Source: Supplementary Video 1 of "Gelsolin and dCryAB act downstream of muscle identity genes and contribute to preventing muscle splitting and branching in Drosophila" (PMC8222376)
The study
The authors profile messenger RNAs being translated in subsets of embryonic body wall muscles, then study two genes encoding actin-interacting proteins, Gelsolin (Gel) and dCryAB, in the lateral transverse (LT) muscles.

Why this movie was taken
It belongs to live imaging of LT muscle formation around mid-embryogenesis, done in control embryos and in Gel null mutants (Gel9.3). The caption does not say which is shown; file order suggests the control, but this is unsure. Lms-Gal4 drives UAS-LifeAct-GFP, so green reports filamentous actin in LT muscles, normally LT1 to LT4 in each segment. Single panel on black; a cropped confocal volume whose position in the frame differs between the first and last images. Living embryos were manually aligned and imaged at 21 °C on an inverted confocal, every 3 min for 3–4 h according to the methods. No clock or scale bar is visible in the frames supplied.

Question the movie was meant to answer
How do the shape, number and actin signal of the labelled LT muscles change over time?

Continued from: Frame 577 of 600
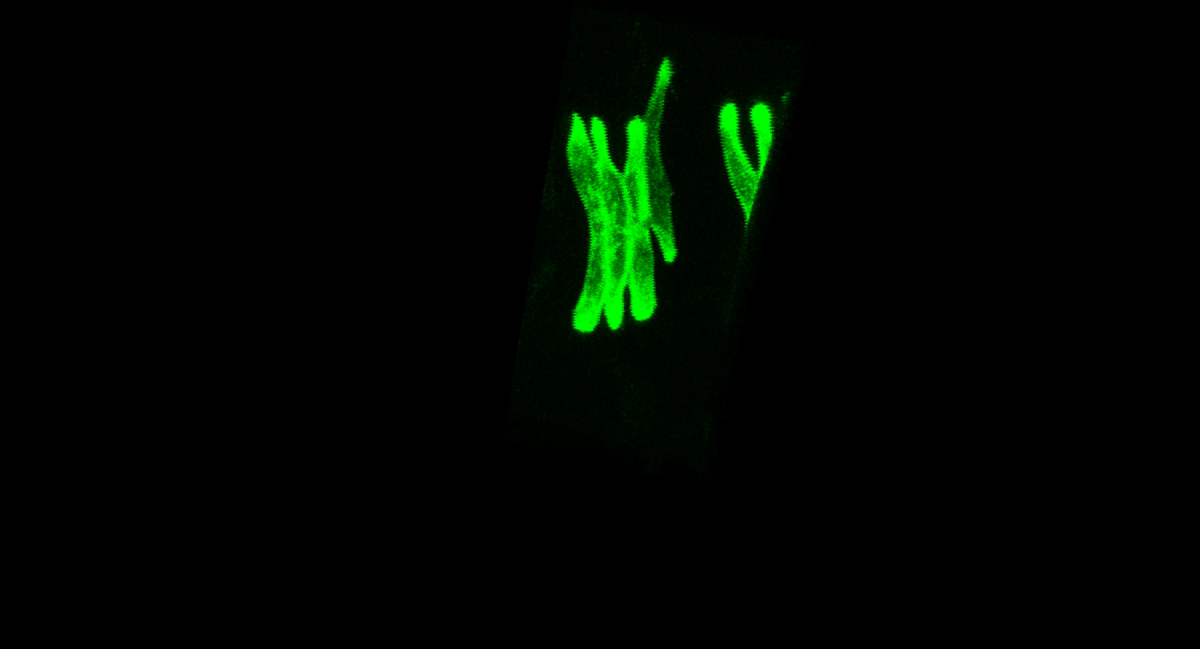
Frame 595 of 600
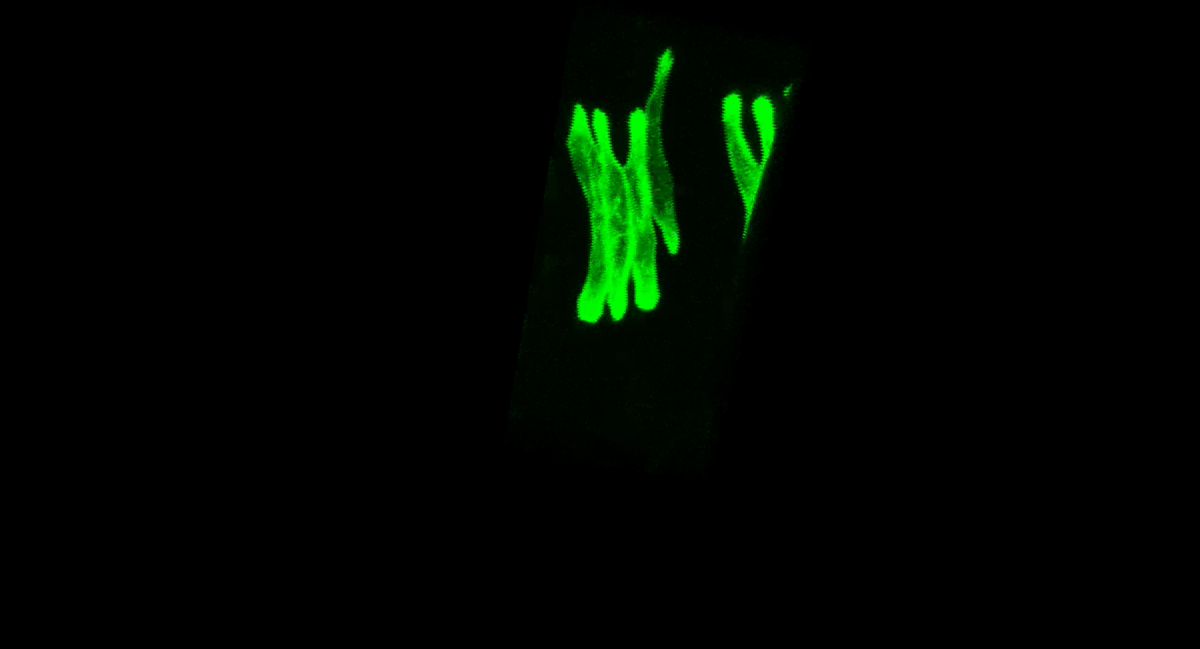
The LT muscles have reached a stable, non-twitching arrangement by the end of the movie. The middle cluster drifts as a unit, and its four muscles keep the same lengths relative to the imaged volume, which argues against sustained contraction. Clefts and rounded, F-actin-rich ends persist, as would fit anchored tips, though tendon cells remain unseen. The fourth muscle loses a small spur from its flat flank, while its offset outline stays continuous.

Inside the second muscle, a short transverse actin line becomes clearer, then looks more branched, and a small spot is again discernible nearby. This weakens my suggestion that a fusion focus had dissolved. The line could be cortical actin, a remnant of fusion or an early filament bundle, but it does not repeat as a sarcomere pattern would.

Across the movie, growth gives way to separation of the ends and denser actin at tips and borders. Four muscles remain the best reading, but genotype cannot be inferred.

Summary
LT muscles form when founder cells fuse with myoblasts, elongate dorsoventrally and anchor to tendon cells, with actin driving each step (known from other work). No clock is visible. The 600 frames hold only 100 distinct images, each shown for six frames; at the stated 3 min per image that is about 5 h, longer than the stated 3–4 h, so each hundred frames is roughly 30–50 min.

The whole imaged volume is drawn about a quarter smaller by the end, so lengths here are relative to that volume. At frame 1 the myotubes carry weak, patchy F-actin. By frame 235 the middle cluster's main body is roughly 40% longer, growing fastest between 79 and 157, though faint early signal makes the figure approximate. Actin then marks its flanks, ragged club-like ends and fine processes. Elongation slows to a few percent per interval and stops by about 445, while the fourth muscle's projection keeps extending past its siblings. From about frame 307 to 445, actin lines sharpen between neighbours, ends become rounded fingers, an enclosed gap opens into a cleft, and the fourth muscle's short end separates from the third.

From frame 385 to 595 the muscles look about 10% shorter on screen, which the shrinking display largely or wholly explains; no contraction or twitch is shown. Attachment, genotype and sarcomeres remain unseen.

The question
The movie answers this partly. Shape is clearest: ragged, joined myotubes (frames 1–235) become smooth, separate-ended muscles closely apposed along their middles (385–595).

Number is answered only for the middle cluster, where four is the best reading and the normal number (PMC3002276). Three muscles are distinct at 385; the offset fourth is convincing by 595. Its gradual appearance reflects better resolution and signal, not demonstrated addition of muscles. The other clusters are cropped.

LifeAct-GFP rises several-fold and moves from patches to tips and borders. Driver output, reporter build-up and late saturation (about a tenth of the middle cluster by 541) prevent reading this as filament amount. The companion Supplementary Video 2 ends with about five labelled muscle-like bodies in its main cluster, so the two embryos may differ in genotype, but neither is labelled and Gelsolin's role is not settled.

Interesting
1. The fourth muscle is offset, reaching beyond its siblings at one end and stopping short at the other (385–595). It is probably LT4 using different attachment sites; a slim process in the third cluster may repeat this. I am fairly confident of the offset, less of identity. Co-labelling tendon cells and LT identity markers would test it.

2. Myotube ends separate while their middles stay together (307–523). In other embryos LT tips likewise space out, lose filopodia and round off as integrin-based attachments mature (PMC6127725). Separate tendon targets or local adhesion loss could cause the spacing; the pattern is clear, its cause a guess. Imaging membrane, integrin and tendon markers, then ablating single tendon cells, would distinguish them.

3. The second muscle shows an actin spot (about 481–547) and later a branched transverse line (595). These could be late fusion, cortical actin or early myofibril assembly. Confidence is low. Faster, higher-resolution imaging with fusion-site, myoblast-membrane and Z-disc markers would help, ideally in both control and Gel mutants.

